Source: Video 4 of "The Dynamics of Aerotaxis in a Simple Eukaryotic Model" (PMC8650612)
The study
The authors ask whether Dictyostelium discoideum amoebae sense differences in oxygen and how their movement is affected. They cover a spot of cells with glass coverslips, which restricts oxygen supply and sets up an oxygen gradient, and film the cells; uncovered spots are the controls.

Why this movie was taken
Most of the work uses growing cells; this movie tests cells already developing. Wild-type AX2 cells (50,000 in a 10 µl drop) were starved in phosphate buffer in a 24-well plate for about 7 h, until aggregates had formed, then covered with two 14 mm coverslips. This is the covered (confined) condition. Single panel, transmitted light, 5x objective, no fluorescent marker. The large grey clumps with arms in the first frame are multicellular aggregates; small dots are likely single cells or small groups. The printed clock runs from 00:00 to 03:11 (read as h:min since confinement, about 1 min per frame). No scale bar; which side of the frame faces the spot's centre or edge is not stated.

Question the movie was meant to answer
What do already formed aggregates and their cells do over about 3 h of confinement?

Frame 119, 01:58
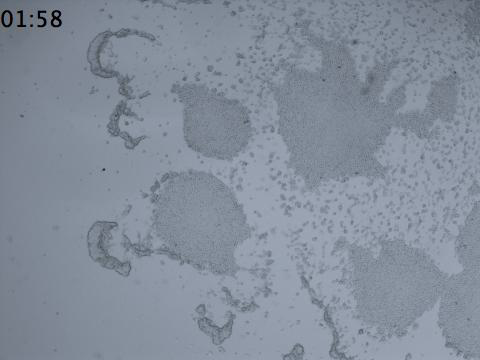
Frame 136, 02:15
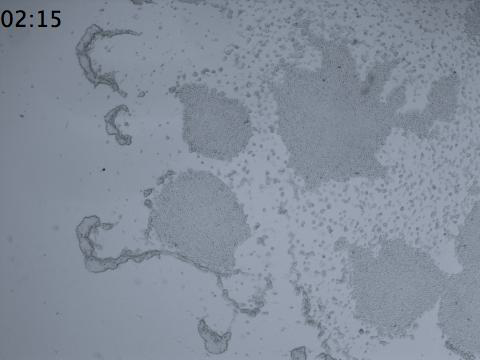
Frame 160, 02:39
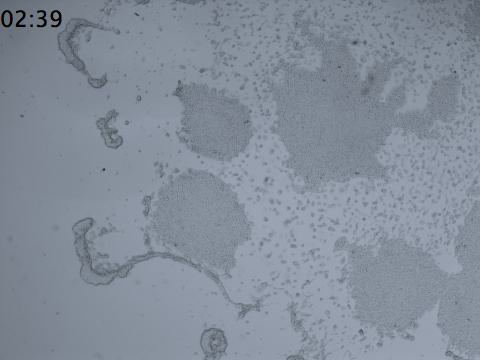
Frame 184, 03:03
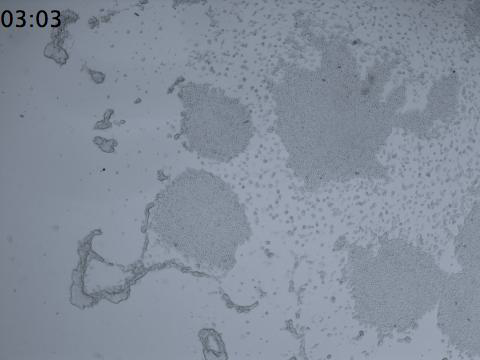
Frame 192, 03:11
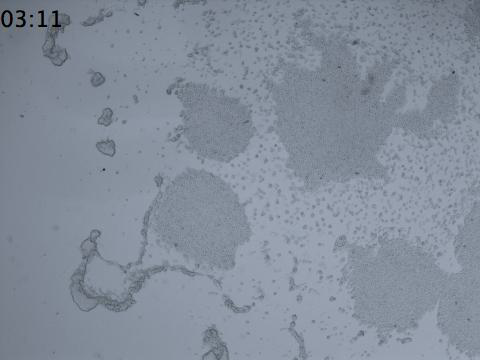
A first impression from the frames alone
The arc's leading side stalls soon after a follower cord joins it, and the new front grows at the junction. Seen in frames: the arc advances steadily until the second cord joins its lower end at about 02:09 to 02:12. By about 02:24 its original leading side has stopped, while the lower bend, where the cord enters, pushes out a broad sheet (02:27 to 03:03). Inference: arriving cells may set which side of a collective leads, by crowding or by bringing a cAMP signal, or the cord may tether the old front mechanically. A fading outward gradient alone would not explain why advance resumes at the junction. This is one case, so the timing may be coincidental.

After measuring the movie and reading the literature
Moving amoeba front turns after a cord joins
In one of one such joins, a crescent of starving amoebae stopped moving left and began advancing downward about 12-15 minutes after a trailing cord of cells joined it; it had already slowed before the join, and two neighbouring crescents stopped or turned at about the same time without one, so the movie does not show that the cord caused the turn.

The tests that would settle cause (labelled cord cells, cutting the cord, oxygen or cAMP imaging, many joined and unjoined crescents) cannot be run here. What follows is one event, one of one thick joins timed.

When starving Dictyostelium aggregates are covered, cells leave the flattened remains as cords and crescents that crawl away. The first reader noticed that the crescent from the oval aggregate lost its leftward lead after a second cord joined its lower end, and that a new front grew near the junction.

The turn is real. The field is stable. Contact comes at frames 132-133 and the bodies are continuous by 134-135. The left edge halts at 144-145 and the lower edge starts at 146-147. The heading of newly invaded ground flips from -33 to +94 degrees and stays downward.

The account needs two corrections. The crescent did not advance steadily until the join: its left edge fell from -0.96 px/frame over frames 86-121 to -0.40 over 122-132, and ran at -0.50 over 133-144, so contact itself did not slow it. A one-break fit hides this. Nor did the new sheet start where the cord enters; it spread from a lower-left lobe already broad before contact and reached the cord side later. The lower edge had advanced, paused at frames 103-109 and then resumed.

Neighbours are mixed. Of three other crescents, the small one stopped at 142-145, the middle one turned downward at about 153 on few pixels, and the top one kept going. Two of three thus changed course at about the same time without a thick cord joining, though a thin thread may touch the small one. Video 3 sheets also curl and change lobes, but at 18 minutes per frame joins cannot be timed.

Some measurements go against my reading. The flip is abrupt, follows the join by 12-15 minutes, is on the cord's side, and reverses a slight upward drift, so it was not visibly under way before contact. I still favour spontaneous lead-switching, at 55%, with cell inflow the main rival. Tethering fits poorly. Inflow and cAMP were not measurable.

The source paper describes loosening and collective movement but not this event. Direction switching after merging is known in mutant arc-shaped collectives. What is left as new is one wild-type, low-oxygen example whose cause is open.

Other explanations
1. Cells arriving from the cord redirect the sheet. About 20%. For: the delay, the abrupt flip, the side; thresholded area (x<130) rises from 1278 px (frame 128) to 1712 (144) and about 1800 (160-168). Against: that area includes cord and spreading, so it is not a cell count; the first new sheet is off the entry point; cord flow was unreadable.
2. Field-wide change, e.g. in oxygen. About 12%. For: arc stop 144-145, small stop 142-145, middle turn about 153. Against: top crescent continues.
3. cAMP brought by the cord. About 8%. Coarse texture passes through pieces by eye but texture energy gave no usable wave. Waves in AX2 streams are established (PMC6478855).
4. Mechanical tether. About 5%. Against: the left edge moved at -0.50 px/frame for about 12 frames after contact, no slower than before it, and the sheet nearest the cord is the part that advances.
5. Drift, splice or focus artefact: excluded. The small ring lies near the frame's bottom edge, but its top edge also stays at y 322-325, so its stop is not just clipping.

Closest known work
Nearest: PMC3725511 (opened): arc-shaped collectives of non-chemotactic Dictyostelium mutants; on head-on collision cells coalesce, glide in circles, and some switch direction. Same: direction change after merging. Differs: mutants, two arcs head-on, not a wild-type cord joining from behind under low oxygen.
PMC8650612 (source, opened): same movie; event not reported.
PMC8378850 (opened by keyword): covered colonies; the ring in buffer disintegrates and aggregates form; nothing on joining in the passages seen.
PMC13710842 (opened by keyword): mutant cells align on collision; continuous supply gives rotating spirals.
PMC12130873 (opened by keyword): swarms as active droplets that elongate, split and shed clumps; food gradient.
PMC6478855 (opened by keyword): cAMP and optical-density waves in AX2; bears on the signalling rival only.
PMC7213982 (not opened; abstract): contact following locomotion.
Left as new: one timed wild-type, low-oxygen example of a join followed by a turn, with cause unknown.

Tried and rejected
Coarse texture masks gave halos and caught the clock and static specks; replaced by background-subtracted masks. The one-break fit places the change at the join but blends two steps. The middle crescent's leftmost edge was too irregular for speed; its heading is used only as weak evidence. The cord-flow kymograph and texture-wave peaks were unusable. My first draft said a turn was already under way before contact; the heading test went against that and it was dropped.

